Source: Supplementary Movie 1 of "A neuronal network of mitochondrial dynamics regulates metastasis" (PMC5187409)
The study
The authors study syntaphilin (SNPH), a protein known from work on mitochondrial trafficking in neurons, and test what it does to mitochondria and to cell motility and invasion in cultured human tumour cells.

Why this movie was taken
It compares individual mitochondria in living LN229 human glioblastoma cells given control siRNA (left, labelled CTRLsi) or siRNA against SNPH (right, labelled SNPHsi). Mitochondria carry mito-RFP, shown in grey/white. Coloured dots mark individual mitochondria that were followed by hand through the sequence, and coloured lines are their trajectories; a mitochondrion was followed until a fusion event prevented further tracking. The dots and lines are overlays, not fluorescence. Laser scanning confocal, optical section about 2 µm thick, 37 °C, one frame every 10 s for 1,000 s; the clock in the frames is in seconds. Scale bar 5 µm.

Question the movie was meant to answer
Does depleting SNPH change how individual mitochondria move in these tumour cells (speed, path and distance travelled), and if so how?

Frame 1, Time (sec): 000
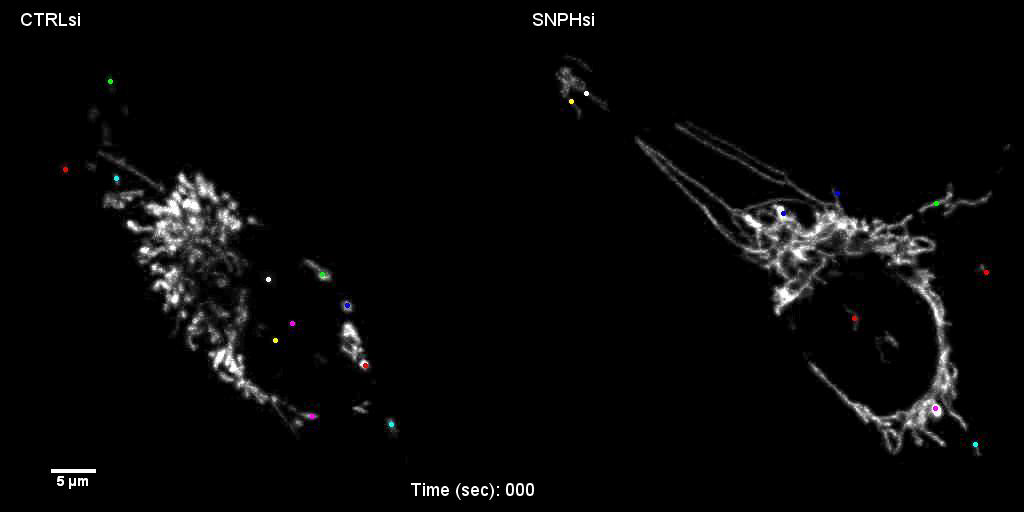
In these glioblastoma cells, mitochondria divide, fuse and travel along the cytoskeleton. From other work, kinesins and dynein, linked to the outer membrane through Miro and TRAK adaptors, carry them over long distances on microtubules, while anchors hold them in place. In axons, SNPH is such an anchor, docking mitochondria to microtubules and opposing kinesin-driven transport. The experiment asks whether it also restrains mitochondria in tumour cells. If so, its loss should give faster, longer or more directed runs, possibly supplying energy to the cell edge.

At time zero mito-RFP shows only distribution and shape. The control cell keeps most mitochondria as short rods and grains crowded to one side of a dark area that is probably the nucleus, with a few isolated ones farther out. The SNPH-depleted cell has a more tubular, apparently connected network wrapping its nucleus. Long, nearly straight tubules, probably aligned with microtubules, run into an extension toward a separate cluster far from the cell body. That fits mitochondria reaching the periphery more readily, but cell shape or a different fusion–fission balance could also explain it, and this is one cell per condition. Most marked mitochondria are isolated or at network edges, where individuals can be followed, so the tracks will say little about the dense network.

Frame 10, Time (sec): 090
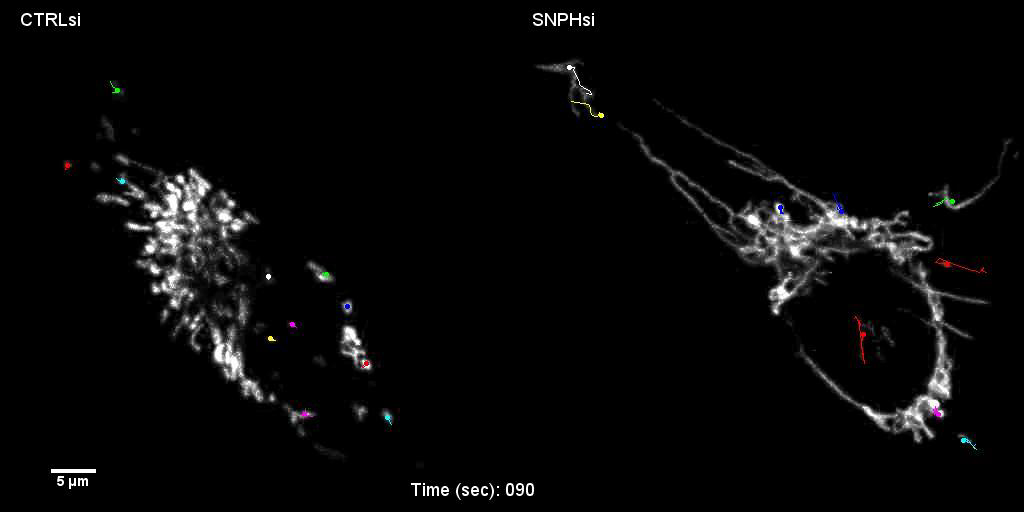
The SNPH-depleted cell moves some of its mitochondria in fast, processive bursts, while the tracked mitochondria in the control stay within roughly 1 µm of their starting points. In the depleted cell, one isolated mitochondrion beside the nucleus and one over it jitter in place until about 40 s, then run some 4–5 µm, at times near 0.2 µm/s, before reversing. Their nearly straight paths suggest motor transport along microtubules, and the reversals probably reflect competition between kinesin and dynein.

Transport is not simply outward: the mitochondrion beside the nucleus first runs inward, and in the distal cluster one mitochondrion moves away from the cell body while another moves toward it. Thin tubules also extend outward from the perinuclear network, probably pulled by motors.

This fits loss of a tether, but round mitochondria embedded in the depleted cell's network barely move, so mobilisation is selective. The control's small wandering tracks look confined, though differences between individual cells could contribute.

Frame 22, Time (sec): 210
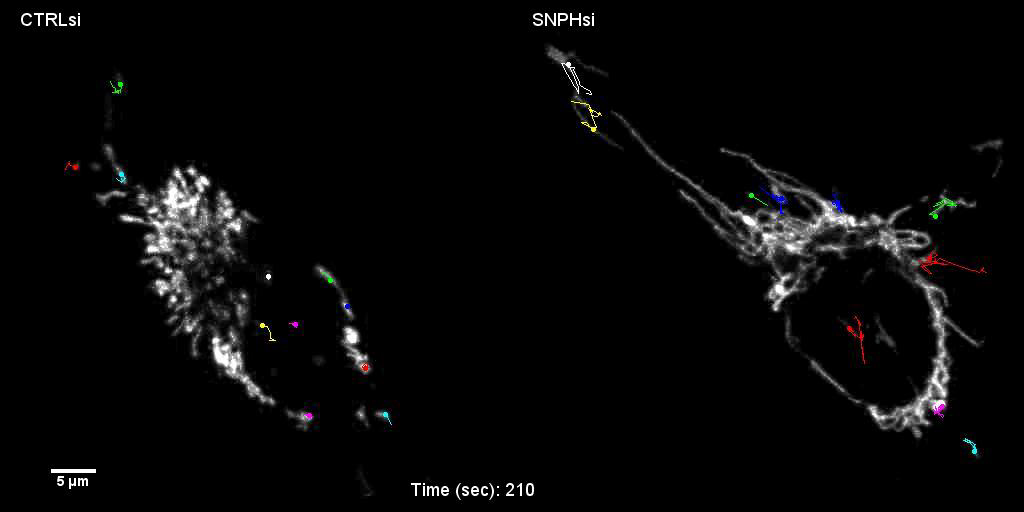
The SNPH-depleted cell keeps its mitochondria mobile, but tracked runs often reverse, so distance travelled exceeds net displacement. The mitochondrion beside the nucleus reaches the network edge by 110 s, then makes short back-and-forth moves there. One in the distal cluster shuttles about 3 µm along nearly the same path, as if opposing motors alternate on one microtubule track.

Longer-range delivery also occurs: a thin tubule extending from the network appears to separate, and its outer fragment travels several micrometres to the distal cluster by 210 s. Fission followed by kinesin-driven transport is likely, though part of the tubule could have left the thin optical section. A round mitochondrion I called nearly immobile makes a roughly 2 µm excursion and returns, so even some network-associated ones can be mobilised; another at the opposite nuclear edge still only jitters.

The control cell's mitochondria remain mostly confined, but one runs nearly 2 µm after about 170 s. Its motors therefore work, consistent with SNPH limiting run frequency or length.

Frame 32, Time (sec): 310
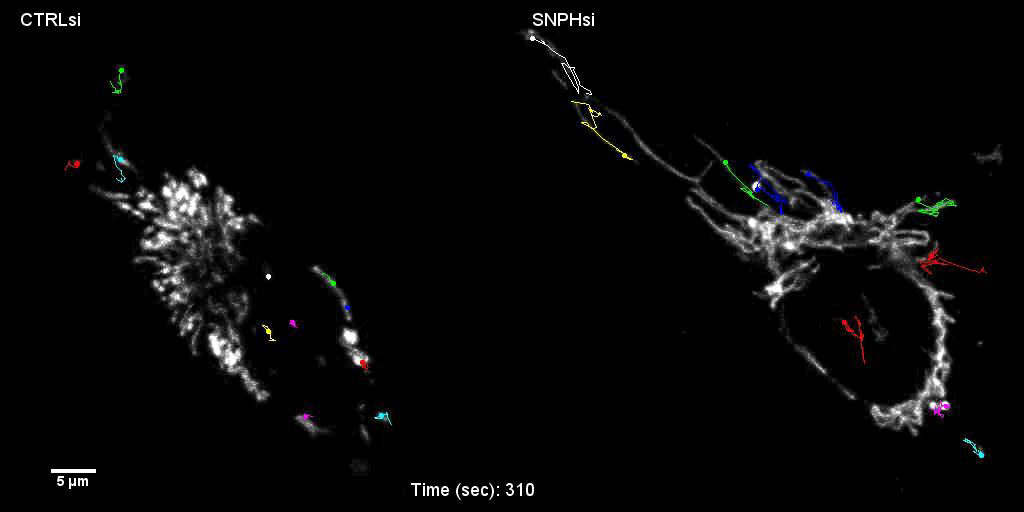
The SNPH-depleted cell now converts more of its motility into net displacement. The distal mitochondrion that had shuttled along one path advances about 5 µm outward in steps, pausing from about 260 to 290 s. Its neighbour runs about 4.5 µm toward the cell body by 240 s, peaking near 0.3 µm/s, then stalls. Such run-and-pause behaviour suggests motors engaging and disengaging; the stall shows that mitochondria can still stop without full SNPH levels, perhaps through other anchors or lost motor engagement.

Near the nucleus, a round mitochondrion at the network edge travels about 4 µm outward by 240 s, then reverses partway after 280 s. Another moves about 5 µm outward from 240 s, and a tracked tubule tip also advances. Tubules beside the nucleus shorten or leave the optical section, so the network is being remodelled both ways.

The control makes only 1–2 µm moves, and its earlier runner turns partly back. The contrast is thus in run length, not the presence of movement.

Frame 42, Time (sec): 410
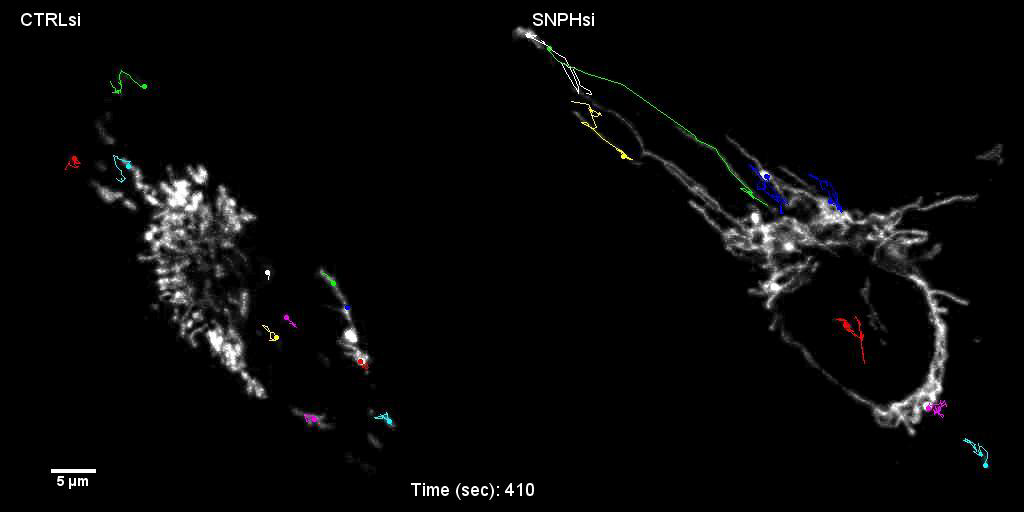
The SNPH-depleted cell sends a piece of its perinuclear network to the end of its extension, the longest run so far. A thin tubule still joined to the network first pushes its tip outward at 0.1–0.2 µm/s. Between 360 and 370 s the tip separates, leaving a tubule on the same path, and the detached piece slows beside the distal mitochondrion by about 400 s. Its leading end has advanced roughly 20 µm since 310 s, at about 0.3 µm/s in the fastest stretch. Fission followed by kinesin-driven transport along microtubules is likely, although thinning out of the optical section could mimic the break. The track implies nearly 1 µm/s for one 10 s step, but there the mark passes from within the tubule to the detached piece, so it overstates the speed.

Motility remains selective: the two earlier distal travellers stay nearly stationary, while one near the network retreats about 4 µm. Beside the nucleus, two tracks end, by 330 and by 410 s, where tubules now extend. This fits fusion, the stated stopping criterion, so mobile mitochondria probably rejoin the network.

The control's outermost mitochondrion moves about 3 µm, exceeding the earlier 1–2 µm range, but others stay confined. Run length and peak speed still separate these two cells.

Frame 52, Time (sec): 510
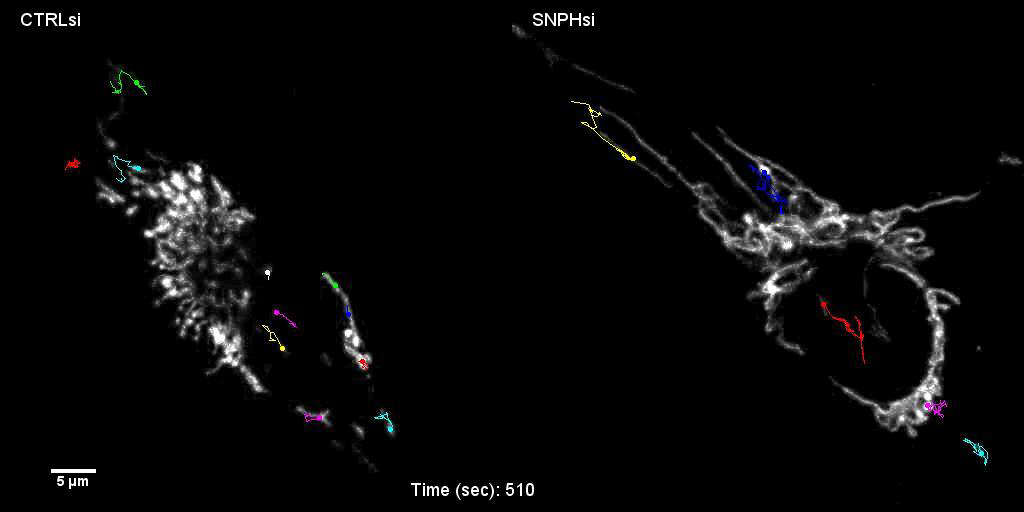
The SNPH-depleted cell now reverses traffic in its extension and remodels its network. The long-distance runner's track ends by 430 s beside the distal mitochondrion. From that same place a thin tubule then draws out toward the cell body, its inner end covering about 10 µm by 480 s, at up to roughly 0.4 µm/s, while its outer end separates from the cluster. Dynein could be pulling out the returning runner, or a tubule formed by its fusion with the distal mitochondrion; the movie cannot decide, since the track has stopped. The distal neighbour's track ends by 510 s as that cluster dims, so fusion and loss of focus are both possible. A mitochondrion on the upper side of the network, which had run out and back, is also lost by 430 s as it rejoins the network, consistent with fusion.

Along the nuclear edge, a continuous tubule breaks between 430 and 450 s, and its ends draw apart to a gap of about 4–5 µm by 510 s. Fission followed by recoil or motor pulling would do this, though the thinning stretch could have left the optical section. Over the nucleus, a mitochondrion that had been jittering resumes and moves some 3 µm in steps, so a pause need not mean stable docking.

The other tracked mitochondria in this cell move 1–2 µm or less, much like the control's. SNPH loss therefore probably permits intermittent long runs rather than continuous motion.

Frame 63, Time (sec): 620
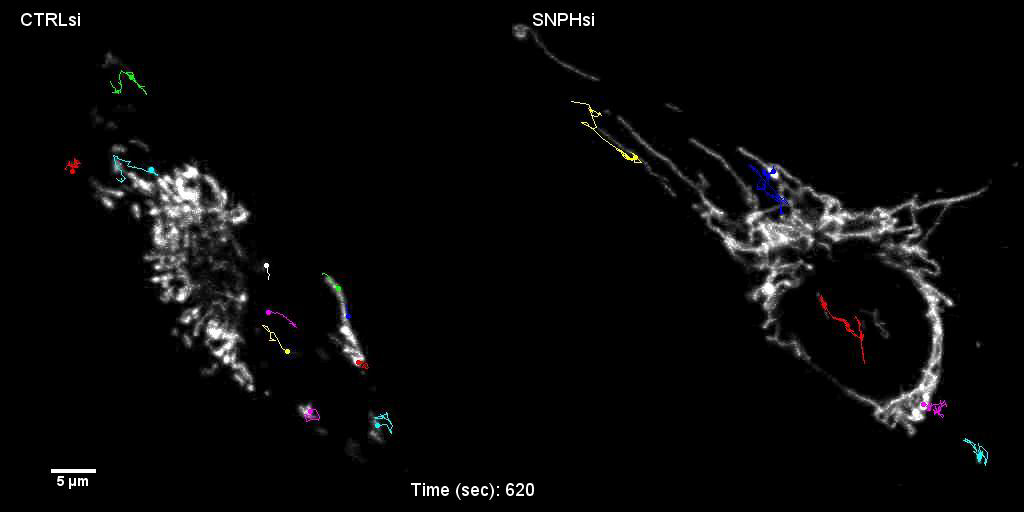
The SNPH-depleted cell now shows its mobility mainly in tubules, while its tracked mitochondria pause. One tubule in the extension loses its tip by 520 s, and the fragment, about 2 µm long, travels 4–5 µm outward by 600 s while the remaining tubule shortens. Fission followed by motor transport is likely. Farther out, a long tubule slides both ways before ending farther from the cell body, with its outer end curled, perhaps buckled as motors push it against a barrier.

The broken tubule I described at the nuclear edge is continuous again by 620 s. Its ends may have re-fused, or the gap may partly have been a stretch out of focus, so the fission reading is weaker. New cross-links between tubules elsewhere also suggest fusion.

The tracked mitochondria in this cell move about 1 µm or less, while some in the control move 1–2 µm, so the tracked populations do not differ as expected here. SNPH loss still fits intermittent mobilisation, and tracking individuals misses much of the network's movement.

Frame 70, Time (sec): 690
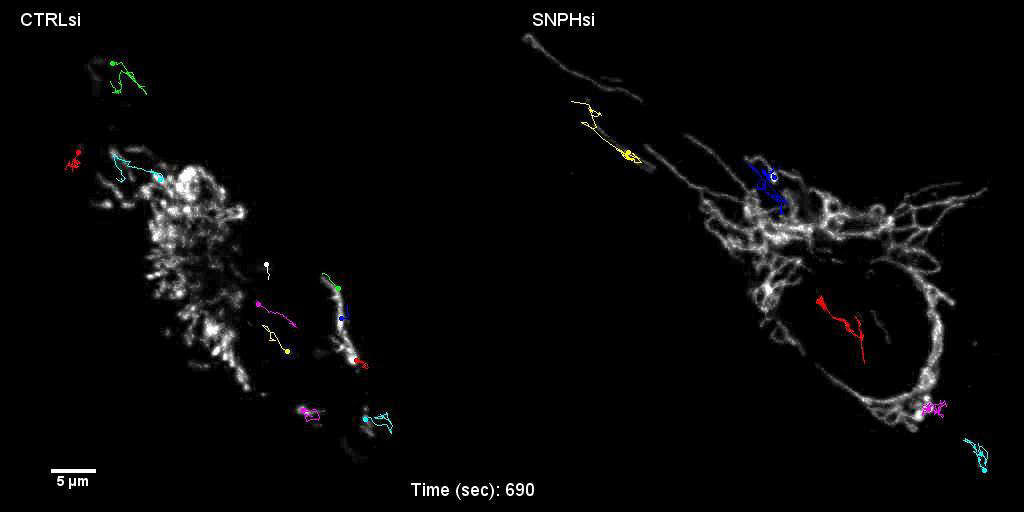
The SNPH-depleted cell now brings two of its detached tubules together in the extension. The long distal tubule, which had slid outward, drives its inner end back toward the cell body, about 3 µm by 630 s. The fragment released earlier from the network runs outward to meet it. By 640 s they overlap in a forked end, and by 690 s a short rod, probably that fragment, lies beside the tubule farther out, some 7 µm from its 630 s position. It therefore seems to slide along the tubule rather than merge with it, as two cargoes pulled in opposite directions on shared microtubules would. The long tubule's outer tip meanwhile retreats only 1–2 µm and uncurls. Dynein pulling the inner end taut would explain this and supports buckling as the origin of the curl. Another tubule in the extension shortens by about 4 µm, mostly after 640 s.

The nuclear-edge tubule thins by 640 s and shows a gap by 660 s, near its earlier break. Repeated fission is possible, but recurrence at one site strengthens the out-of-focus explanation; beside the gap, a small loop forms.

Tracked mitochondria again fail to separate the cells: in the depleted cell the largest shift is nearly 2 µm, whereas two peripheral control mitochondria move over 2 µm, one of them about 2 µm within 10 s by its track. Short, even fast, moves evidently do not require SNPH loss.

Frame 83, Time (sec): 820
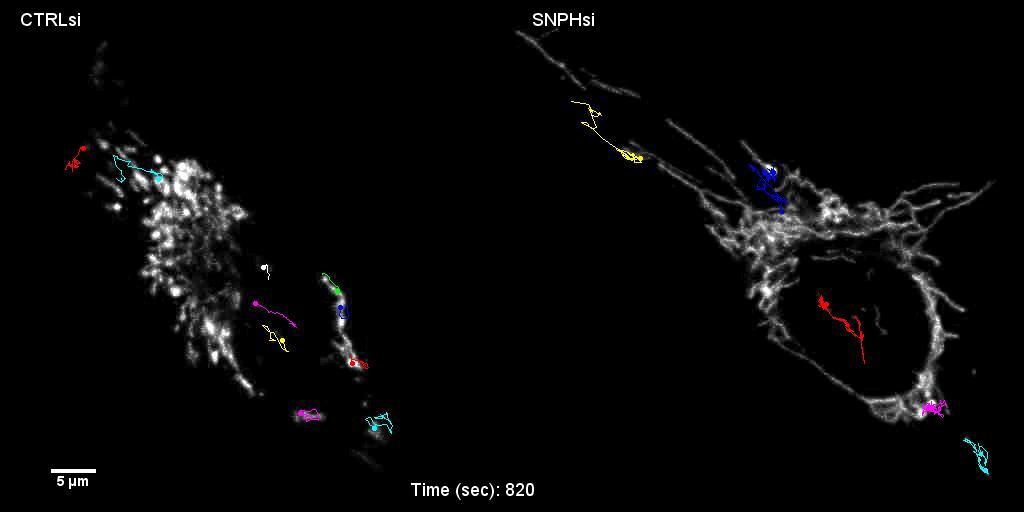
The SNPH-depleted cell now moves mainly its tubules, while individual tracked mitochondria stay close to where they were. One tubule in the extension advances its tip about 3 µm outward, and another grows out beside the cluster above the nucleus, probably drawn along microtubules by kinesin. The long distal tubule bends sharply where the short rod lies against it from about 750 s, and by about 810 s a gap divides it there. Fission under tension is possible, but the thin stretch could simply have left focus. The nuclear-edge gap closes by about 710–730 s, thins at 750 s and is continuous again by 770 s, so that stretch either re-fuses repeatedly or drifts in and out of the section.

Tracked mitochondria move about 1–1.5 µm or less in both cells, so this interval gives no separation. The control's outermost track ends by 730 s just as its mitochondrion meets a larger curved one. The joined signal is still there at that moment and dims only afterwards, so fusion or close overlap fits better than loss of focus: control mitochondria fuse too. The control's dense cluster also looks more granular, with rods and rings giving way to rounder grains, perhaps from fission, light stress or a focus shift.

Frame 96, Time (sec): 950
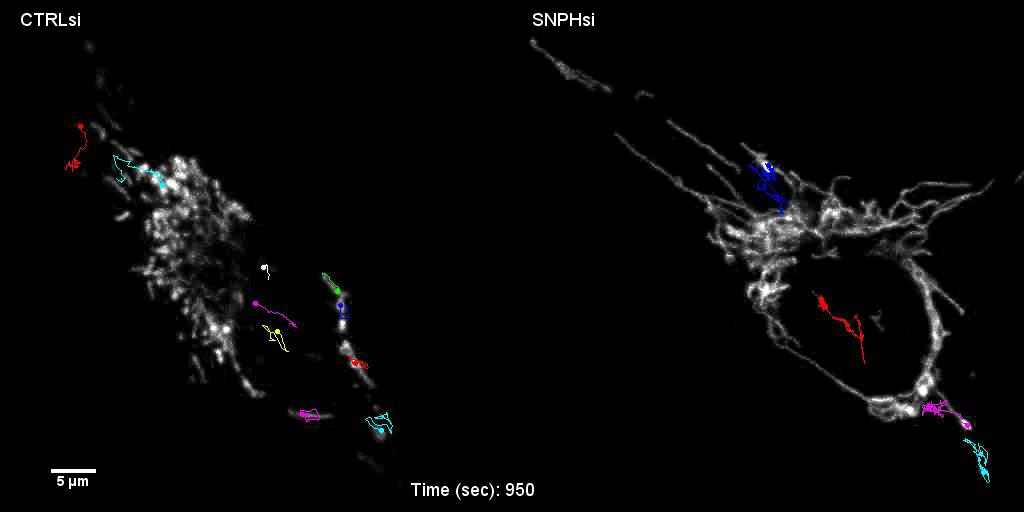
The SNPH-depleted cell mobilises a mitochondrion that had shifted no more than 1–2 µm at the nuclear edge: it stays there until 890 s, runs some 3 µm within 10 s (about 0.3 µm/s), and creeps on to nearly 5 µm from its start by 950 s. A thin tubule now connects it to the network, so a motor, probably kinesin, may have drawn it out while still attached. Its long pause was therefore not permanent docking.

In the extension, the track of the distal mitochondrion that had earlier run toward the cell body ends by 870 s as a network tubule spans its position. Fusion is plausible. That tubule then retracts about 3 µm between 890 and 950 s, perhaps through dynein. The distal tubule's gap closes by 910 s, favouring a focus effect, but a new break leaves a small inner fragment by 930 s.

The control's peripheral mitochondrion drifts about 2.5 µm outward over the whole interval, much more slowly; others shift 1 µm or less. Its cluster again shows fine rods, weakening my fragmentation reading.

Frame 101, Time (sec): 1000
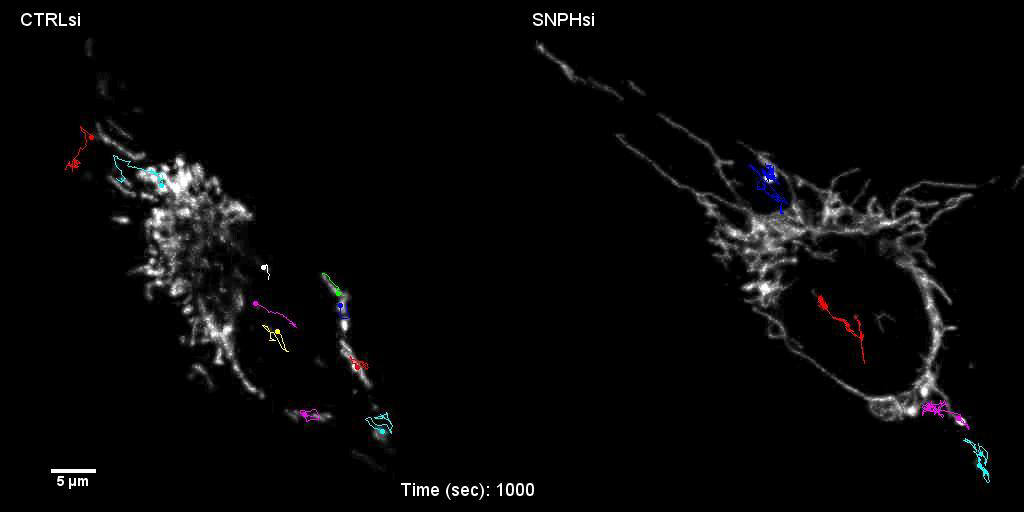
The SNPH-depleted cell ends the sequence with tubule remodelling and one short run. In the extension, one tubule pushes its outer tip about 1 µm outward while its inner part appears to join a neighbouring tubule rooted in the network, probably by fusion. The small inner fragment of the distal tubule moves about 1.5 µm outward and nearly closes the gap. A round mitochondrion at the network edge moves about 2.4 µm toward the network within 10 s, then turns partly back, while its other tracked mitochondria shift by roughly 1 µm. The control's peripheral one moves about 1.7 µm back toward its cluster.

These final tracks understate the difference, because several of the depleted cell's longest travellers have already dropped out, some probably through fusion. Over the whole sequence, SNPH loss accompanies longer, faster but intermittent runs in both directions, while most control mitochondria wander locally. That fits SNPH restraining motor transport in tumour cells as in axons, where it binds both mitochondria and microtubules (PMC4930613). The depleted cell's network also shifts as a whole by roughly 1.5 µm over the sequence, so only the longer moves clearly report transport. With one cell per condition, this comparison cannot exclude ordinary cell-to-cell variation or differing network connectivity, and it does not test cell motility.

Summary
In glioblastoma cells, motors probably carry mitochondria along microtubules while anchors and network connections restrain them. The two cells differ from time zero: the control has short rods and grains crowded beside the nucleus, the SNPH-depleted cell long, apparently connected tubules. From about 40 s, mitochondria in the depleted cell make nearly straight runs of 4–5 µm, often reversing, at up to 0.2–0.3 µm/s. Between 310 and 400 s a tubule tip extends, probably separates by fission, and reaches the distal mitochondria, its leading end covering about 20 µm at up to roughly 0.3 µm/s. From 430 s a tubule runs back about 10 µm from the same place. Thereafter motion is mainly in tubules and fragments that extend, retract, slide past one another, break and rejoin, although some breaks probably reflect focus. One mitochondrion that had hardly left the nuclear edge runs some 3 µm within 10 s after 890 s. Control mitochondria mostly make 1–3 µm moves. A few accumulate nearly 5 µm of net displacement by slow steps, and one makes an isolated 2 µm step, so they are not fixed. Runs in the depleted cell are intermittent and bidirectional, as expected if a brake on transport is weakened.

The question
Yes for this pair, though cause is not settled. SNPH depletion accompanies longer and straighter runs, greater distances and faster movement: over the first 510 s the tracks average about 0.03–0.09 µm/s, leaving out the one whose mark jumps onto a detached tip, against 0.002–0.03 µm/s for ten of the eleven control tracks (one was too faint to measure). Hand-marking jitter contributes to both. Paths often reverse, so distance exceeds displacement. The difference is not continuous: from about 510 to 820 s net displacements are similar in both cells. One cell per condition, hand-picked mitochondria, different starting networks and selective track loss limit a causal answer. The authors' companion movie of 15 cells per condition helps: mitochondrial patterns change more between successive frames after SNPH siRNA, which supports faster dynamics but does not separate transport from shape change. Knockdown validation and SNPH rescue are still needed.

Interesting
First, only four of ten tracks in the depleted cell survive to 1000 s, against ten of eleven in the control. Mobile mitochondria may meet and fuse with the network more often. In the companion movie, marked fission and fusion events are about two to four times denser per mitochondrial area after SNPH siRNA, in line with this. Confidence is moderate, since focus loss also ends tracks and automatic detection can mistake crossings for fusion. Photoactivated matrix GFP would measure fusion directly, ideally in volumes.

Second, the depleted cell's network is more tubular from the start. In the companion movie, mitochondrial objects are of similar length in both conditions, so this is more likely variation between cells than an effect of SNPH. Confidence is low to moderate. Blinded morphology scoring in volumes, with SNPH rescue and DRP1 or mitofusin manipulation, would settle it.

Third, mobilisation is selective: a mitochondrion at the nuclear edge stays within 1–2 µm until 890 s, then runs outward with a tubule linking it to the network, while neighbours stay put. Residual SNPH, other anchors, or network tethering could hold it. I am confident of the heterogeneity, not its cause. Imaging mitochondria with microtubules, endogenous SNPH and actin, then acutely disrupting each cytoskeleton, would test this.

